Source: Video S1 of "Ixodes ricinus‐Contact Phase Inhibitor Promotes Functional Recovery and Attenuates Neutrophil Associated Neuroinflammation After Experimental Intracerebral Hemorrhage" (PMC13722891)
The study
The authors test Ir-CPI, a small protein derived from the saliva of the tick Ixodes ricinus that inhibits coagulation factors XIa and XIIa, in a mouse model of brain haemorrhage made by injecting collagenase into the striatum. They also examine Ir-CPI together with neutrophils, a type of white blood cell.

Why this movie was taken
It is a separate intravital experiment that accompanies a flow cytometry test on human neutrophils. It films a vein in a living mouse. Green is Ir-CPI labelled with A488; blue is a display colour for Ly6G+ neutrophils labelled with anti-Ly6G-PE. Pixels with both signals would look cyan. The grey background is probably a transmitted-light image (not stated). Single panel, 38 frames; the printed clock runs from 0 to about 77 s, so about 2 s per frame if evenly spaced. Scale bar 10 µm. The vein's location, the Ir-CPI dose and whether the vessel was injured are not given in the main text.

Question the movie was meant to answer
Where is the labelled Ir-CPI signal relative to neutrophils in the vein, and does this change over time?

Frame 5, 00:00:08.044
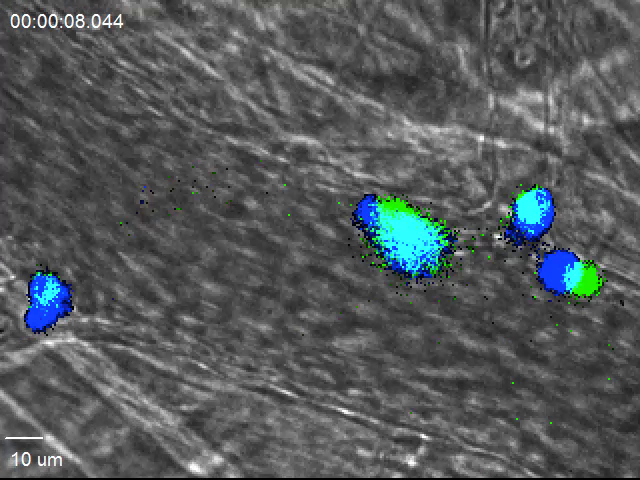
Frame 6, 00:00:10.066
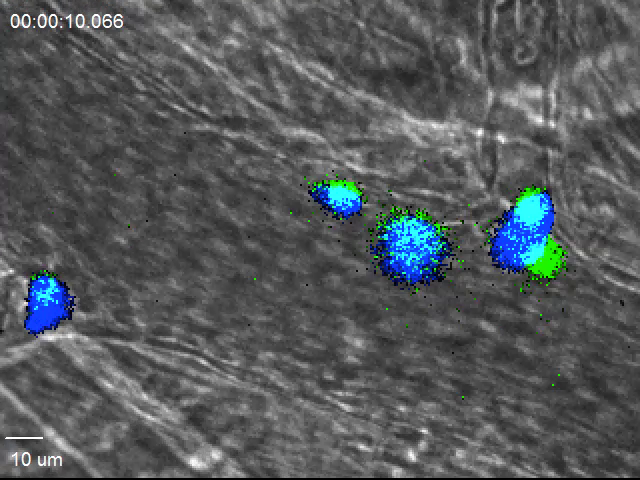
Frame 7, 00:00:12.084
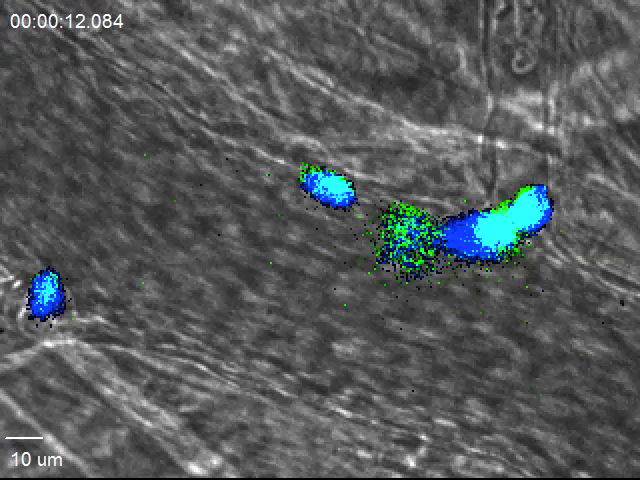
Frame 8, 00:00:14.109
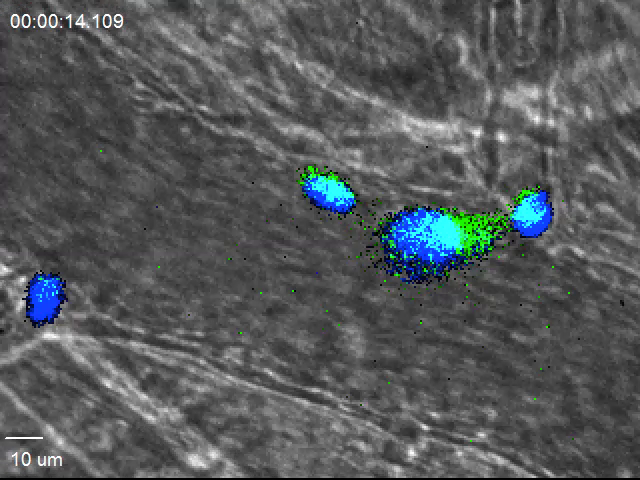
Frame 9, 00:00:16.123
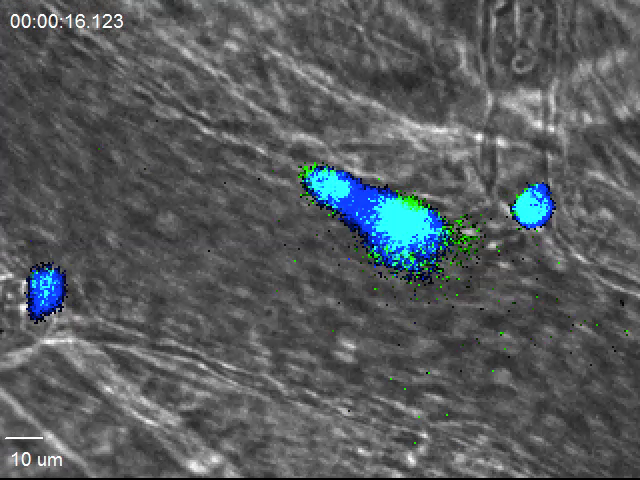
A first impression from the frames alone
Neutrophils in the same plasma differ strongly in Ir-CPI signal, with poor cells mostly near one wall. Seen: the 8–10 s roller beside the smaller held cell has a dense Ir-CPI disc, and both compact held cells stay rich throughout. At 28 s a large, sharply Ly6G+ round neutrophil near the opposite wall is followed only by sparse Ir-CPI. The 36–38 s roller there is similarly weak, and the opposite held cell is almost negative after about 16 s. Known: neutrophils differ in age, activation and surface receptors. Inference: Ir-CPI may mark a subset, for example activated or previously exposed cells, instead of equilibrating with every neutrophil. The wall bias equally allows a tilted focal plane or uneven excitation in the Ir-CPI channel, and fast cells may be missed.

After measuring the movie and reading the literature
Uneven drug signal on neutrophils: mostly imaging
White blood cells in one vein look unevenly coated with a tick-derived drug; for moving cells the two colours were recorded at different moments, so the difference cannot be trusted, but one of three sharply seen stationary cells is consistently drug-poor for an unknown reason.

The first reader saw that neutrophils in one vein differ in how much labelled Ir-CPI they carry, with poor cells near one wall. The tests that would decide this, raw simultaneous colours, flat field, z-stacks and single-stain controls, cannot be run on this single display-coloured movie.

Part of the observation holds. Of three compact held cells, one, on the opposite wall, is green-poor. In 13 of 13 later frames with good blue its green/blue ratio is at most 0.016, and its green is near the level of empty boxes. At higher blue than the right held cell's dimmest frame it has 3k green against 138k. The other two held cells do not fade. But this cell did show green in frames 3-9, its blue also falls, and it sits at the image edge. A focus index near it stays flat, which speaks against defocus, but cannot exclude uneven excitation, bleaching of that cell or the departure of a neighbour. The cause is untested.

The rollers are weaker evidence. The frame 5 roller is rich (0.60) and the frame 15 lower-wall cell poor (0.14). Yet in 10 of 10 movers with both colours, green lies up-track of blue by 23-87 px, so the colours were not taken together; one roller implies about 0.6 s. The tissue also moves. Both lower rollers that could be followed change strongly between frames: one from 0.14 to well above 1 as its blue vanishes, the other from no detectable green to 0.45. These links are inferred. The stationary blurred central cell drops from 0.56 to 0.15 in 2 s. So a single-frame ratio is not a stable property of a cell.

Against my reading, upper and lower events do differ (6 against 4, p 0.04), though counting one more green-poor upper/right roller gives p 0.13, and the events are few, hand-picked and not independent. I call the wall bias unproven, not absent.

The paper reports spatial association only, unquantified in mouse, and over 98% positive human neutrophils. Its Methods name a CCD camera without channel timing. No figure of this experiment exists to view. The nearest opened paper, PMC7295040, already shows an FPR2 ligand marking only some neutrophils in cremaster vessels; neutrophil uPAR, a factor XII binding site, rises on activation. A real difference would be a new case of that kind. Verdict: roller and wall pattern most likely an imaging effect (about 65%); one held cell remains unexplained, and no subset can be claimed.

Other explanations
1) Real difference or loss of Ir-CPI on the opposite held cell (about 35% for that one cell; about 20% as a subset of neutrophils). For: roughly fivefold deficit at matched blue, 13 of 13 frames, focus index flat, other two held cells not fading. Against: n = 1; its blue also falls (345-464k in frames 1-6, at most 270k from frame 11); blue and green correlate over the movie (rho 0.70); it did carry green in frames 3-9, so it is not a fixed negative cell; human neutrophils are over 98% positive in the paper.
2) Local excitation deficit or tilted focus at the left edge (about 30% for that cell). For: it sits at x about 45 of 640 and its late blue follows its own height (rho 0.44, p 0.02). Against: green on it in frames 3-9, a small mover beside it in frame 1 at 0.41, flat bright-field focus index; but no bright mover passes there later, so not excluded.
3) Bleaching of that cell (about 15%): other held cells stable; local dose unknown.
4) Departure of a green-bearing neighbour from an early two-lobed object (about 15%): blue area shrinks from about 2100 to 800-1400 px; not resolved.
5) Motion blur lowering green in fast rollers (about 10%): frame 15 green and blue spots equally wide (13 px SD); upper roller with 61 px lag still 0.72.

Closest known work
Nearest opened: PMC7295040 (passages read). In mouse cremaster vessels a fluorescent FPR2 ligand labelled only some Gr-1+ neutrophils (saline: 3.95 Gr-1+ cells vs 0.69 double-positive). Same: a circulating labelled compound marks part of the neutrophils in venules. Different: other ligand, counted across mice, spinning disc. Left as new: only that the compound is Ir-CPI, in one cell.
PMC13722891 (source, passages read): association, no heterogeneity in mouse.
PMC6713930 (passages read): review; FXII binds neutrophil uPAR, which rises at the surface on activation. A link to Ir-CPI is my inference.
PMC13118196 and PMC7187339 (not opened, search results only): neutrophil heterogeneity; intravital motion artefacts.
No paper on uneven Ir-CPI on neutrophils appeared in searches.

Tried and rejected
- Speed or blur alone: rejected (upper roller, 61 px lag, 0.72).
- Global bleaching: rejected (right held cell 0.49/0.46/0.48).
- Synchronous flicker: not supported.
- Display threshold alone for the held cell: not enough unless its green is about fivefold lower than the right cell's.
- Defocus for the held cell: bright-field focus index gave no support; it may be insensitive to a few micrometres and does not sample the green exposure.
- "No wall bias": tested and came out p 0.04 (6 vs 4 events), 0.13 with the frame 24 roller, so I no longer claim absence.
- Limits: hand-drawn boxes; frames 4 and 28 rollers merge with held cells; frame 13 edge cell's green falls off-image; frame 24 roller has only 3.0k green within reach.
- Detection control: the same measure recovers green on the frame 5 roller and right held cell (all 38 frames).

